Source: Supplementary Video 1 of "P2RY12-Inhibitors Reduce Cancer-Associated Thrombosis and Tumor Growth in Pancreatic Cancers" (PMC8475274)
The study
The authors compare antiplatelet drugs in mouse cancer models and test, in cultured cells, what the ADP receptor P2RY12 does in the cancer cells themselves. ADP activates this receptor; ticagrelor blocks it.

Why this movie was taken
It is part of the live imaging of BxPC3 cells, a human pancreatic adenocarcinoma line (written "BPC3" in the caption), in serum-deprived medium. Left panel: cells given ADP, 20 µM. Right panel: cells given ticagrelor, 10 µM. There is no untreated panel. Imaging is by holotomography (Nanolive CX-A), which needs no dye; grey level reflects refractive index, so denser material looks brighter. The methods give one image every 15 min for 16 h; the printed clock (h:m:s) runs from 00:00:00 to 16:01:00. Scale bars 10 µm. The authors added text labels and, later in the movie, a graph of total dry mass as fold change from the start (orange and yellow lines, matching the ADP and ticagrelor label colours); these cover part of the cells.

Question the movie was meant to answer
Do the shape, compactness and dry mass of the cells change over time under each treatment, and do the two treatments differ?

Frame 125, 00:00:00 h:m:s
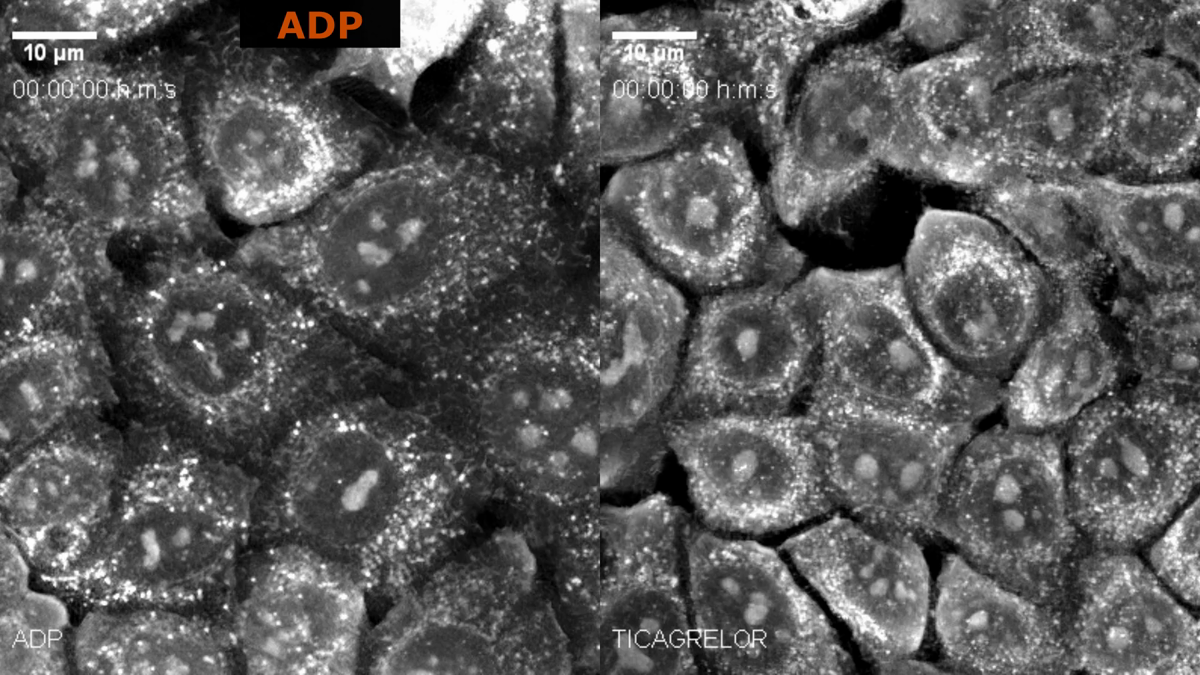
These are BxPC3 pancreatic cancer cells, epithelial cells that grow as attached sheets, in which refractive index reports how concentrated the protein and lipid are. Each nucleus is comparatively dilute and holds dense nucleoli, the sites of ribosome assembly. Around it the cytoplasm is packed with bright granules, probably lipid droplets and lysosomes, with fine threads that may be mitochondria.

In platelets, P2RY12 couples to Gi, lowering cAMP and favouring PI3K-Akt signalling; in other BxPC-3 work ADP raised Akt and ERK activation (PMC7016832). The experiment asks whether the receptor supports cancer cells directly: with serum growth factors withdrawn, does ADP sustain mass and spreading, and does ticagrelor oppose this? Ticagrelor could block signalling by ADP the cells release, or lower the receptor's unstimulated activity, since it is an inverse agonist; it also inhibits the adenosine transporter ENT1 (PMC10953389), so an effect need not prove P2RY12 involvement.

At the start, both populations look viable: nuclei are intact, nucleoli prominent, and I see no widespread blebbing or fragmentation. The cells under ADP are mostly broad and thin with indistinct borders, while those under ticagrelor are smaller, more closely packed and sharply outlined, with narrow clefts and one bare patch between them. Because this difference exists at time zero, it may reflect local density or earlier exposure; each field must be compared with its own start.

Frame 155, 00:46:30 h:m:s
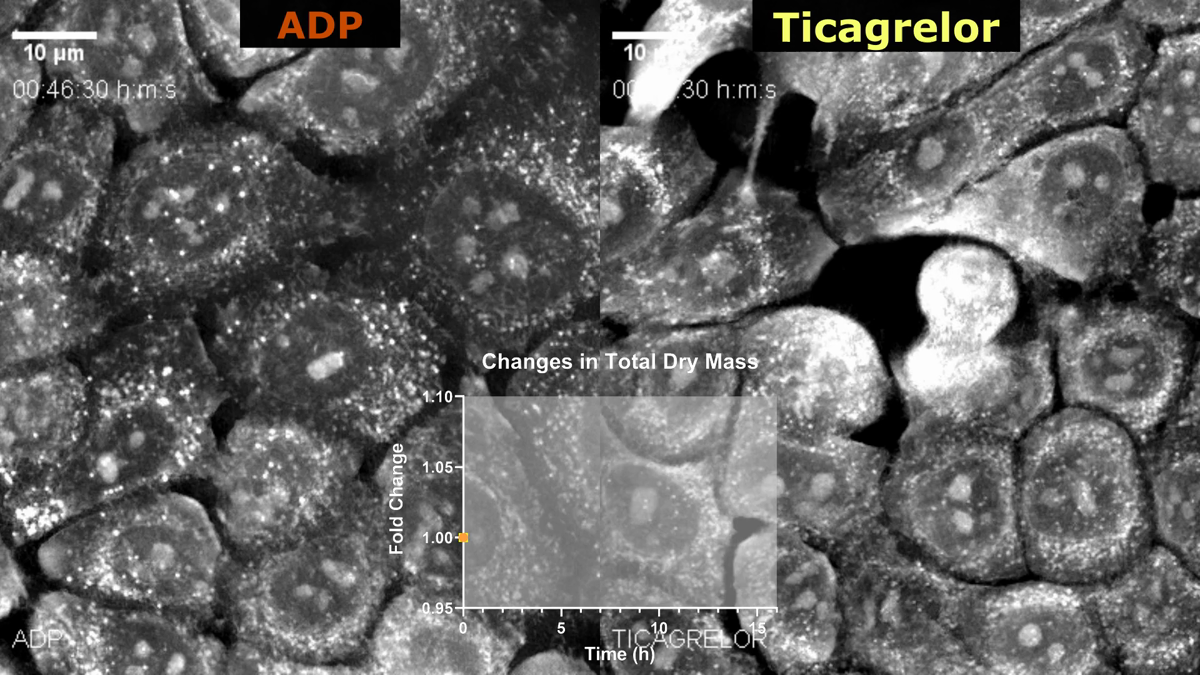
In the ticagrelor field, cells around the bare patch pull in and round up while their neighbours keep their footing. The cell beside the patch still shows its nucleus and nucleolus at 15 min, becomes a dense ball by 31 min, and is two-lobed at 46 min. An adjacent cell then domes too. The lobed cell may be dividing, but I see no chromosome plate, and the second rounding cell makes contraction with weakened adhesion about as plausible. A thin strand still links cells across a second opening, probably a stretched contact or retraction fibre.

Minutes are enough for actomyosin and adhesions to remodel, but too short for much growth. Rounding stacks the same material into a thicker cell, so the brightening does not mean mass was gained; the graph still holds only its starting point at 1.00.

Under ADP the cells mostly stay flat with intact nuclei, though a few sharpen their outlines and one briefly rounds beside its neighbours. So compaction is not exclusive to ticagrelor.

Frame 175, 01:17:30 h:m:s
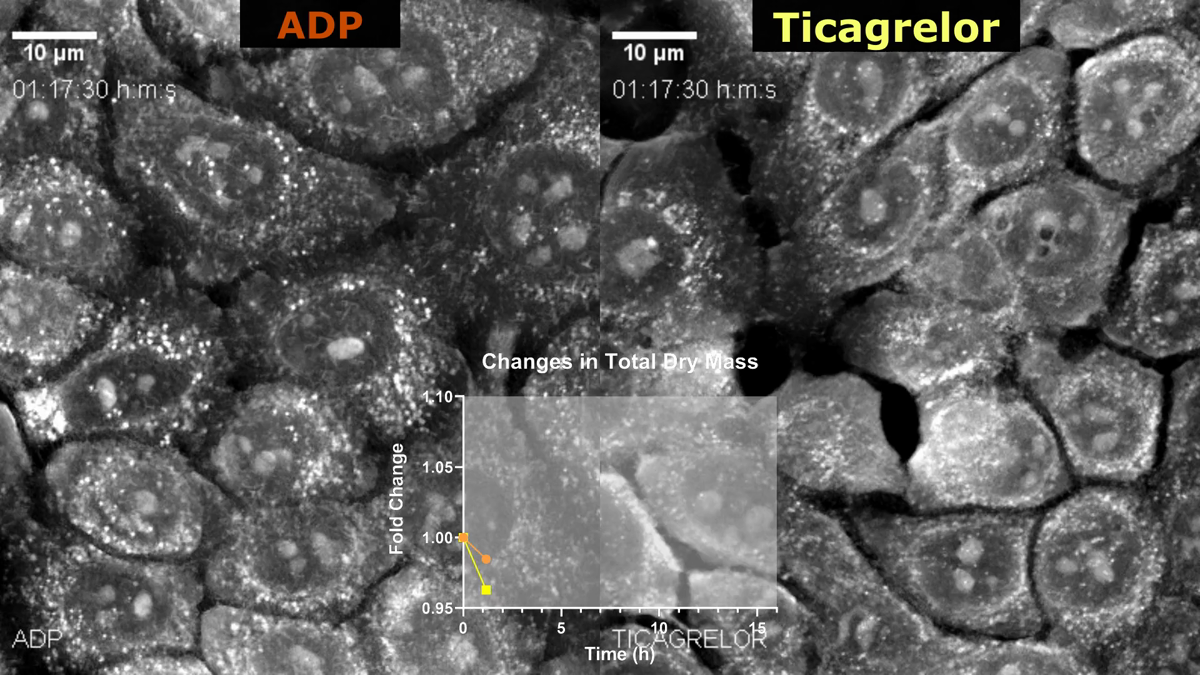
Under ticagrelor, the two-lobed cell has most likely just divided. Its lobes part into two similarly sized bodies by 62 min, and both flatten by 77 min, the upper one faster, as daughters do when they rebuild adhesions after cytokinesis. I did not resolve chromosomes, but this now favours division over the contraction I left open. The domed neighbour also flattens, so its rounding was reversible and not a step toward death.

Cells elsewhere in this field spread too. The linking strand is lost by 62 min, then cells on either side push thin, granule-poor lamellae toward each other, leaving small holes between them while a larger bare area remains at the field's edge. Ticagrelor has therefore not stopped adhesion or actin-driven spreading. The ADP cells shift and reshape modestly, with nuclei intact.

The graph's first new point, near 1.2 h, falls to about 0.985 with ADP and 0.96 with ticagrelor. Serum loss could lower both, but so could cells crossing the field edge. Division should conserve mass, although mitotic mouse stem cells measured by the same technique lost apparent dry mass, perhaps a calibration error (PMC6922317).

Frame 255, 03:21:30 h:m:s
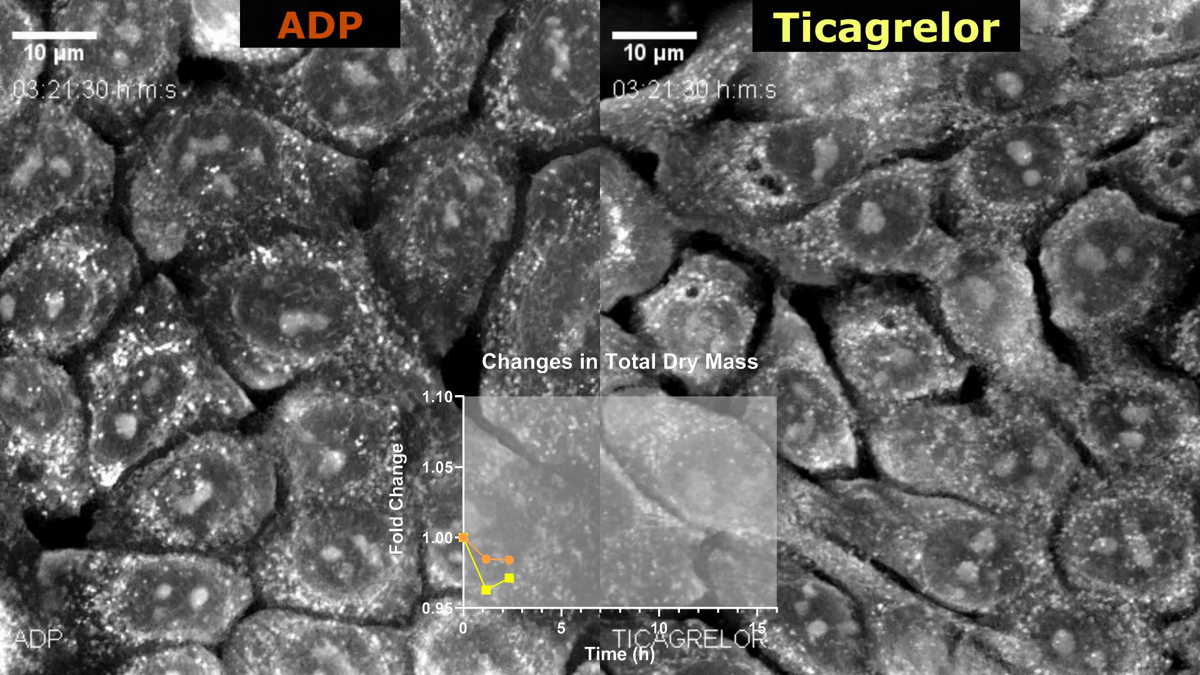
A cell in the ADP field goes through mitosis, this time with the chromosomes visible. It is probably the broad, flat cell with several nucleoli seen until 1:48. By 2:19 it has rounded and lost its nuclear outline and nucleoli, and a dense band crosses its middle, fitting a metaphase plate. At 2:35 the cell is elongated with dense material near opposite ends and a granule-poor centre, as in anaphase, when the spindle separates the chromosomes. A cleft divides it by 2:50, and at 3:21 the daughter fully in view is flattening around a re-formed nucleus. Both fields now show division, so this one is no evidence that ADP drives it.

ADP cells also draw sharper borders and wider clefts. Under ticagrelor, some cells narrow and separate while others spread; low-index vacuoles persist, probably fluid-filled endosomes, beside intact nuclei.

At about 2.3 h, dry mass holds near 0.985 with ADP and recovers slightly to 0.97 with ticagrelor, so no sustained loss is established.

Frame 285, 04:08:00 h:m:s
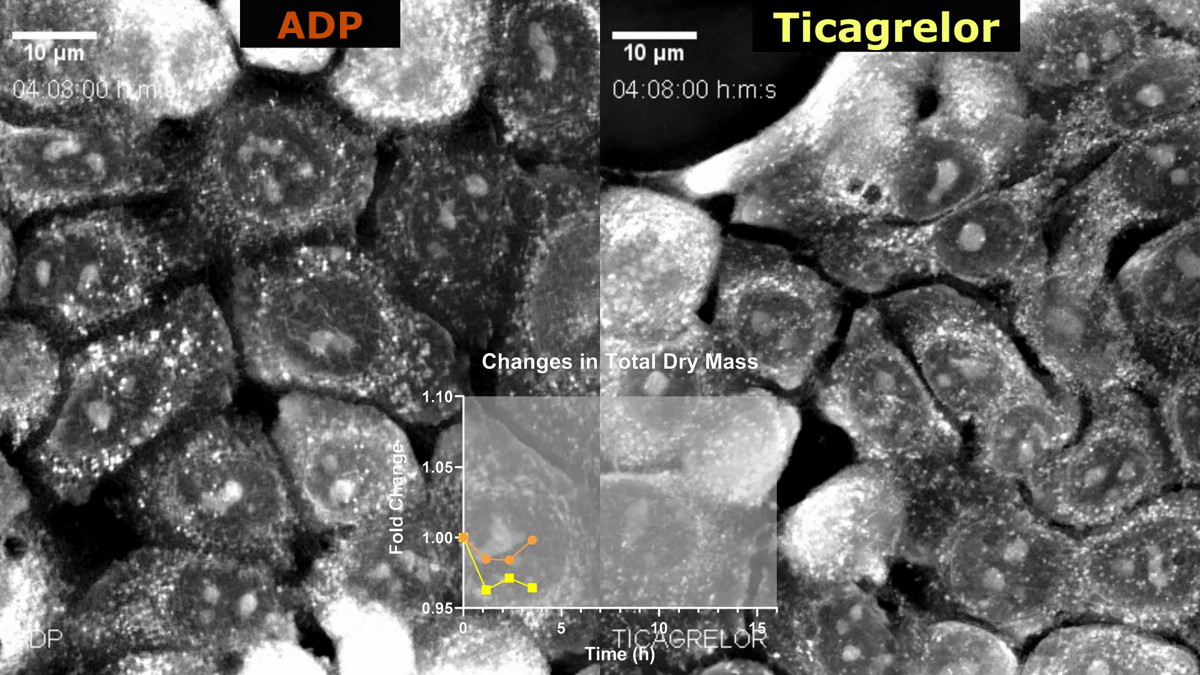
A cell in the ticagrelor field most likely divides, so the drug has not stopped the cell cycle. The cell is broad with a faint nucleus at 3:21, rounds by 3:37 and is a ball about 17 µm across at 3:52, with no nucleus and a clumped interior. By 4:08 two similar, very dense bodies lie apart in its place. The graph covers part of it, and I resolve no spindle-stage chromosomes.

Contractile tension is probably outpacing adhesion at the bare area, which already reached into view by 3:21 and now widens. The cell edge beside it bows inward and thickens into a dense, tapered arm by 4:08, as happens when an actomyosin bundle pulls between anchored points. A neighbouring cell, still flat with a visible nucleus at 3:52, becomes a granule-filled dome within about 15 min; approaching mitosis is possible. Nearby, the compact, vacuole-bearing cell spreads instead, so compaction remains local and reversible.

ADP cells also round into very dense bodies at the field's margins by 4:08, while central cells keep intact nuclei and nucleoli, so compaction still does not separate the treatments. Dry mass begins to: near 3.5 h ADP returns to about 1.00 while ticagrelor slips to about 0.965. Cells crossing the field edge could account for that as well as growth.

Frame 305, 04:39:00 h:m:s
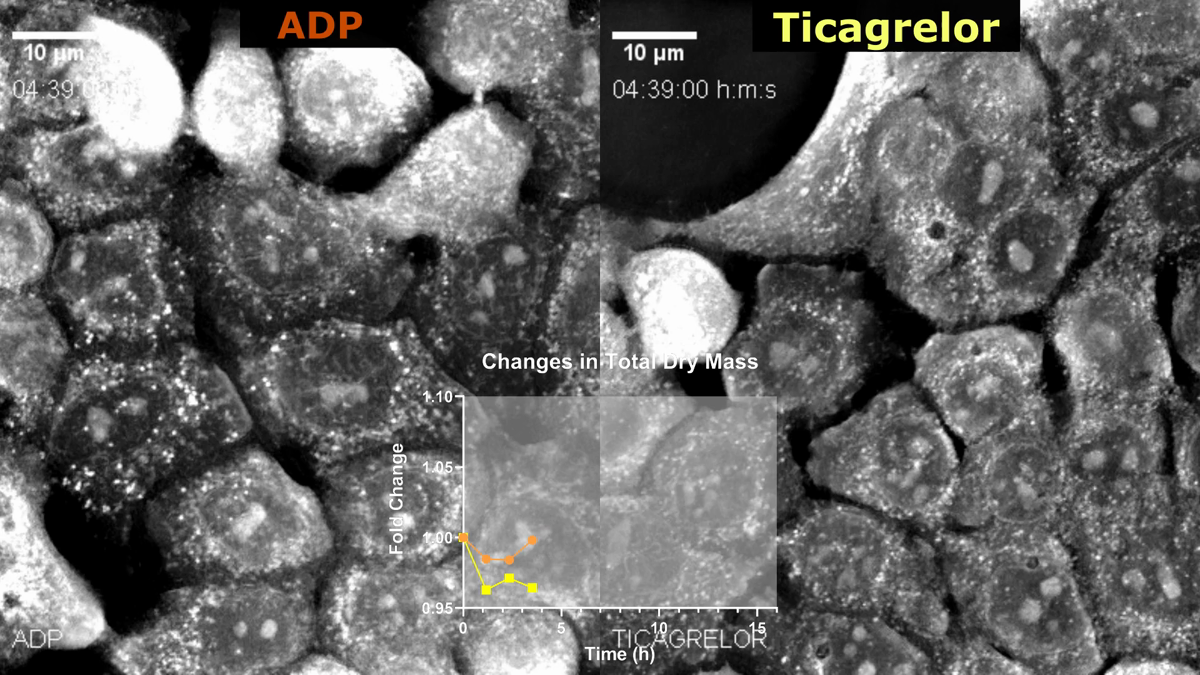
Two of the dense ADP bodies I called compaction now look mitotic. One carries parallel dense bands at 4:23, fitting condensed or separating chromosome sets, and by 4:39 a thin, dense bridge joins two less dense cells near that place, as in late cytokinesis, when a midbody links the daughters. The other is broad and two-lobed at 4:23 and has become two dense bodies, joined by a short strand, by 4:39. Both are probable, not certain, because neighbours shifted and I cannot track every body.

Under ticagrelor, the two bodies left by the rounded cell flatten by 4:23, and by 4:39 they show nuclei with several small nucleoli, which strengthens the case for division there. Tension around the bare area redistributes. The dense arm thins to a strand by 4:23, then the cell edge spreads again into a smooth, inward-curving border, probably actomyosin pulling between anchors. The granular dome shrinks and brightens without clear chromosomes. Several nucleated cells draw together into one coherent cluster as the cleft between them closes, so cell contacts still form.

The graph adds no new point, so this reshaping has no mass reading yet.

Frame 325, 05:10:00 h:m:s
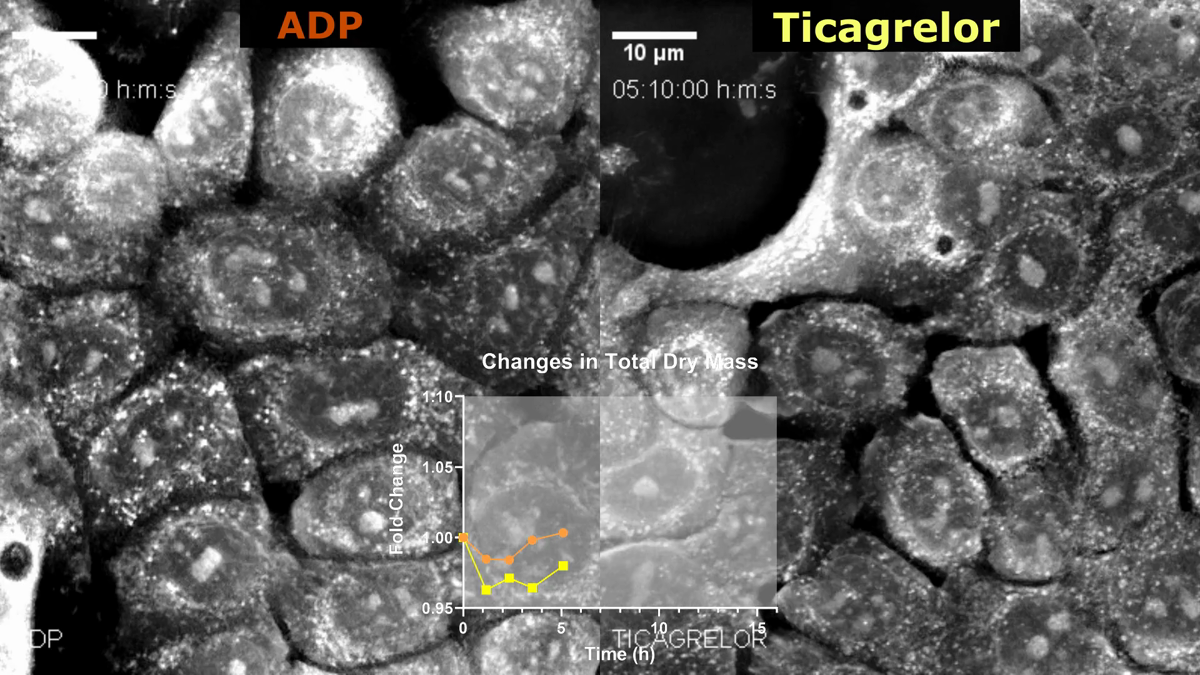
Both pairs of likely daughters under ADP now return to interphase, which strengthens the case for two divisions. The first bridge has shrunk to a dense dot at the contact by 4:54, perhaps a midbody remnant. By 5:10 the lower partner has spread and both cells show nuclei with several nucleoli, as expected once ribosomal gene transcription resumes. The second pair still shares a thin strand at 4:54; by 5:10 both of its cells also show nuclei and nucleoli. The broad central ADP cell instead draws in its thin margins while its nucleus stays intact, probably by cortical contraction.

Under ticagrelor, the granular dome flattens and dims within 15 min and comes to lie against a similarly granular cell. That argues against irreversible collapse; it could be a reversed contraction or a division partly out of view. The border cell thickens again along the bare area, still under probable actomyosin tension, and clefts sharpen around several cells.

Near 5 h, dry mass rises to about 1.005 with ADP and 0.98 with ticagrelor. Ticagrelor cells are therefore not steadily losing mass; the gap is about what it was at 1.2 h, after narrowing and widening in between, and cell traffic could contribute.

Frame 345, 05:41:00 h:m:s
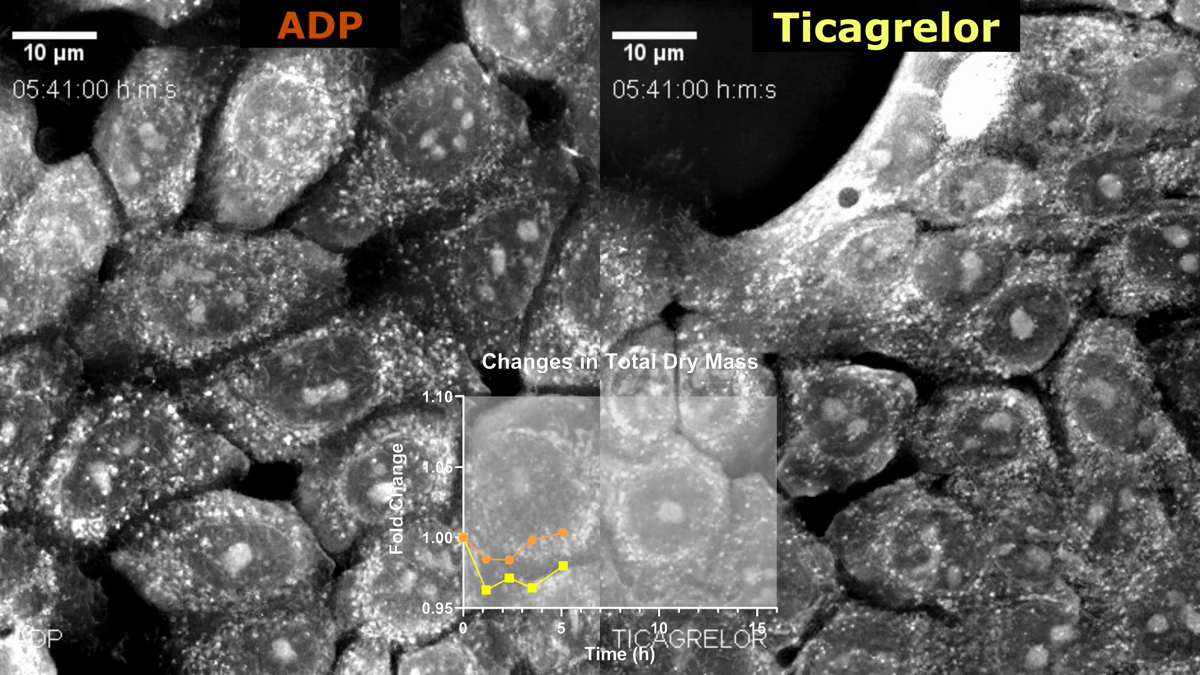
The dense ADP cells at the upper margin keep relaxing, which fits renewed adhesion after rounding, in some of them after division, rather than death. Between 5:10 and 5:41 they go from bright domes to flatter, angular cells with nucleoli, their material spread into a thinner layer. The broad central cell reverses its withdrawal: it is thin and wide by 5:25, then draws into a tapered shape by 5:41 with the same intact nucleus and nucleoli. Such swings within 15 min fit alternating protrusion and actomyosin contraction, not growth. Clefts around it and its neighbours open again.

Under ticagrelor, a thin, granular sheet with fine projections occupies part of the bare area's lower margin by 5:41, where a dense strand lay at 5:25. Probably the border cell or a neighbour spread there as tension eased. Beside the bare area, a very dense body comes into view at the field's edge by 5:25. At 5:41 it measures about 11 by 7 µm, smaller than the roughly 17 µm ball that divided in this field, and shows no chromosomes; it could be contracted, dying or mitotic. Some clefts elsewhere narrow.

The graph adds no point, so these shape changes still lack a mass reading.

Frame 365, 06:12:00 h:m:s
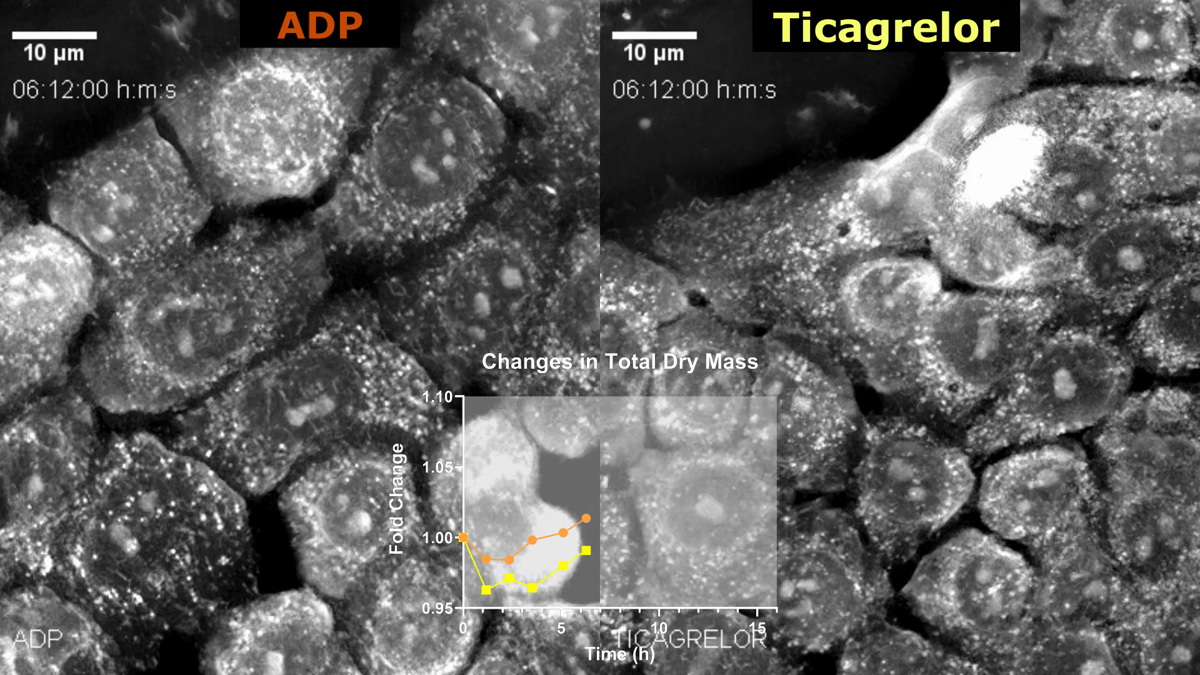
Ticagrelor-treated cells are now spreading across part of the bare area, so the drug still has not stopped actin-driven protrusion. The border stays taut and inward-curving until 5:56. By 6:12 a thin, granule-rich sheet with fine projections covers its lower part, and the dense rim has shrunk to a short stretch, probably as actomyosin tension eased there. Behind it, the vacuole has nearly emptied or closed while two nucleated cells round up. The very dense body has lasted about 47 min without visible cleavage or fragmentation; its saturated interior hides any chromosomes, so its fate stays open.

Under ADP, the broad central cell widens again. A cell further in, partly behind the graph, probably divides: its nucleoli have faded by 5:41, it rounds by 5:56, and by 6:12 it forms two very dense lobes joined at a waist beside a new gap, as when a cleavage furrow tightens. I cannot resolve its chromosomes.

Near 6.3 h dry mass rises to about 1.015 with ADP and 0.99 with ticagrelor. Since 3.5 h both have gained, ticagrelor at least as much, which argues against sustained growth arrest, although cell traffic could contribute.

